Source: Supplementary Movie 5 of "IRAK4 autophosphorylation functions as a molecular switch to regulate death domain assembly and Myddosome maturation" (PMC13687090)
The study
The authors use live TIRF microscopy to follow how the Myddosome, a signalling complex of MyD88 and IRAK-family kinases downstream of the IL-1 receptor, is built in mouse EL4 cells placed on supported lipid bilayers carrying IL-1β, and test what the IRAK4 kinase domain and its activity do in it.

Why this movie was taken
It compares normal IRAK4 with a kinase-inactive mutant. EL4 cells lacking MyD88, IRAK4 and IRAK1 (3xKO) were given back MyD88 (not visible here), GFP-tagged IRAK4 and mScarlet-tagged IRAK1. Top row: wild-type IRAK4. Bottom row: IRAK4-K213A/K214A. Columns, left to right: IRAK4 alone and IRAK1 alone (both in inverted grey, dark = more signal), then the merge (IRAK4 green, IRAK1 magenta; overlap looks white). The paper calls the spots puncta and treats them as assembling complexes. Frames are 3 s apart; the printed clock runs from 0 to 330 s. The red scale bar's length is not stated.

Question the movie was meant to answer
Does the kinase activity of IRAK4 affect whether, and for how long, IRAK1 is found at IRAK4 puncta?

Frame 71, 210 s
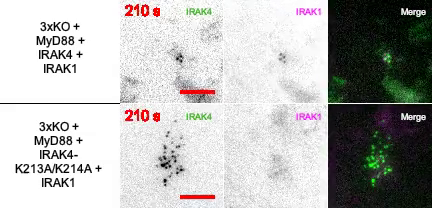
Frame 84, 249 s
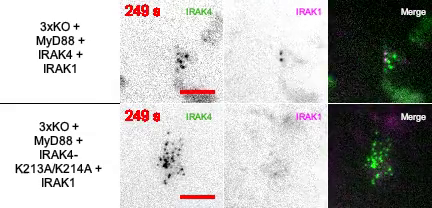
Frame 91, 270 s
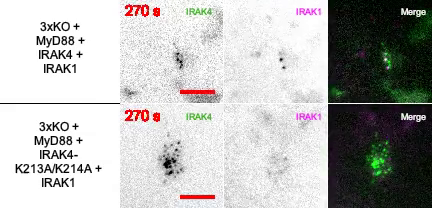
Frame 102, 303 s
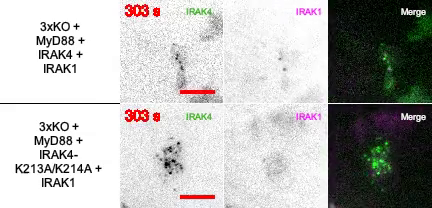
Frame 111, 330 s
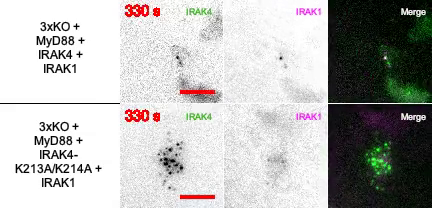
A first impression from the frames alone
One wild-type complex appears to lose and regain IRAK1 repeatedly. Seen: IRAK1 at this stationary site halves by 207-210 s, is back at full strength by 219 s, fades to under half by 300-303 s, then roughly trebles in the last 9 s. IRAK4 there was at least as bright at 312-318 s while IRAK1 was weak. Bleaching cannot produce the gains. Inference: the scaffold may be refilled in pulses after partial release. This sits uneasily with the lack of IRAK1 recovery within 60 s of photobleaching in EL4 Myddosomes [PMC8105725], unless refilling is rare, needs emptied sites, or the spot is several unresolved complexes.

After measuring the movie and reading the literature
IRAK1 signal dips and returns at IRAK4 spots
At one crowded spot in one normal cell the IRAK1 signal really does fall and come back, but IRAK4 around it also dims at those times and neighbouring spots move, so the movie does not show that a single complex is emptied and refilled.

First, what could not be tested: this movie has no membrane or MyD88 reference, no single-mScarlet calibration and only one usable cell. Refilling of one complex is therefore unproven, and several measurements speak against it.

IRAK1 is thought to lock into the Myddosome once IRAK4 admits it, so a complex that loses and regains IRAK1 would matter. The first reader saw this at one site on the edge of the wild-type cluster.

The intensity changes are real at that site (1 of 1). IRAK1 falls from 200 at 201 s to 85 at 210 s and is 234 at 219 s; it declines to 50-60 at 300-321 s and reaches 185 in the last frame. A fit-free aperture agrees, far above background variation. Bleaching cannot give the gains.

One refilled complex is another matter. The site lies 4-5 pixels from other spots that appear, fade and shift. IRAK4 beside it was normal at 210-213 s while IRAK1 was low, which favours the claim. Yet IRAK4 over the whole cluster fell by about a fifth at 207-213 s and then recovered, while total cluster IRAK1 was nearly kept, as rearrangement would give. In the last gain, IRAK4 dropped from 1636 to 656 at 324 s and returned to 2021 with IRAK1. The preceding fade was shared by two other IRAK1 sites. The likeliest explanation is several mobile complexes in one crowded spot (about 60%); the same laboratory has shown Myddosomes merging and splitting on these bilayers.

In four other movies, one isolated, stationary spot resembled the claim: in S2, wild-type IRAK4 with kinase-domain-deleted IRAK1. IRAK1 averaged 1021, 300 and 974 at 306-318, 321-354 and 360-390 s, with IRAK4 at 1646, 1774 and 1504. Two cautions: a second spot there dipped and returned at about the same time, and IRAK4 was partly clipped. Other IRAK1 sites stayed mostly high, so the whole red channel did not fail. Of four full-length S2 events inspected, none was clean.

I found no such cycle in the source passages read or in Supplementary Figs. 1h and 5d; main figures were not available and other supplementary pages were not viewed. The authors stress stability and no exchange, citing FRAP with under 20% IRAK1 recovery in 60 s.

Conclusion: fluctuation seen at one site; cause untested. The deposited raw data, restricted to isolated unclipped spots, could decide it.

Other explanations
1. Partial loss and refilling of IRAK1 on a persistent IRAK4 scaffold, about 15%. For: IRAK4 beside the site normal at 210-213 s; the S2 IRAK1-dKD spot: 1021 +/- 44 (306-318 s), 300 +/- 69 (321-354 s), 974 +/- 190 (360-390 s) with IRAK4 1646, 1774, 1504. Against: cluster-wide IRAK4 dip at 207-213 s; IRAK4 collapse at 324 s; no clean full-length case among 4 S2 WT events inspected; FRAP recovery below 20% in 60 s.
2. Depth or focus change, about 20%. For: cluster-wide IRAK4 dip; edge IRAK1 correlates with the sum of the other IRAK4 sites (rho 0.63, 171-330 s); shared late fade; IRAK4 and IRAK1 return together at 327-330 s. Against: co-located IRAK4 normal at 210-213 s; co-located rho only 0.30, first differences 0.12; neighbouring cell does not dip at 207-213 s.
3. mScarlet dark states, about 5% here; a stronger rival for the one-frame S2 drop (1093 to 276), as fluorophore number is unknown.
4. Bleaching can contribute to the decline, not to the gains.
5. Noise or splicing: excluded for dips of this size.

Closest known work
Nearest: PMC10561168 (opened at passages): MyD88 puncta on the same bilayers merge and then split (Fig. EV1A). Same kind of reorganisation; what is left here is its appearance in IRAK1 against IRAK4, in one spot. PMC8105725 (opened at passages): FRAP of endogenous MyD88, IRAK4 and IRAK1 in EL4 Myddosomes, maximal recovery below 20% in 60 s; tests exchange at bleached puncta after Myddosomes have formed, not spontaneous fluctuation in reconstituted cells. PMC6166714 (opened at passages): biochemical assembly and slow disassembly, IRAK1 interactions stable to 2 h; population data. PMC11168745 (search abstract only, a check, not opened): Myddosome formation in live macrophages.

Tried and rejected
Edge-site IRAK1 against IRAK4: rho 0.00 with the fitted nearest spot, 0.30 with the co-located aperture, 0.63 with the other IRAK4 sites; the answer depends on how the crowded cluster is divided. Automatic dip counts (14 S2 WT, 8 S2 IRAK1-dKD, 2 S7 WT, 5 S7 E-loop, 1 main WT) rejected as a rate: the linker swaps identities and the strips inspected mostly show crossing, drift or crowding. The kinase-inactive row gave 2 long IRAK1 tracks, too few for a control. A movie-wide red-channel dip in S2 is unlikely, since IRAK1 at (29,26) and (35,47) stays mostly high at 321-354 s, but a local shared dip is not excluded because (54,45) dips too. The steady bright sites (45,42) and (44,52) may be clipped and are weak controls. mScarlet blinking searches gave no usable kinetics.

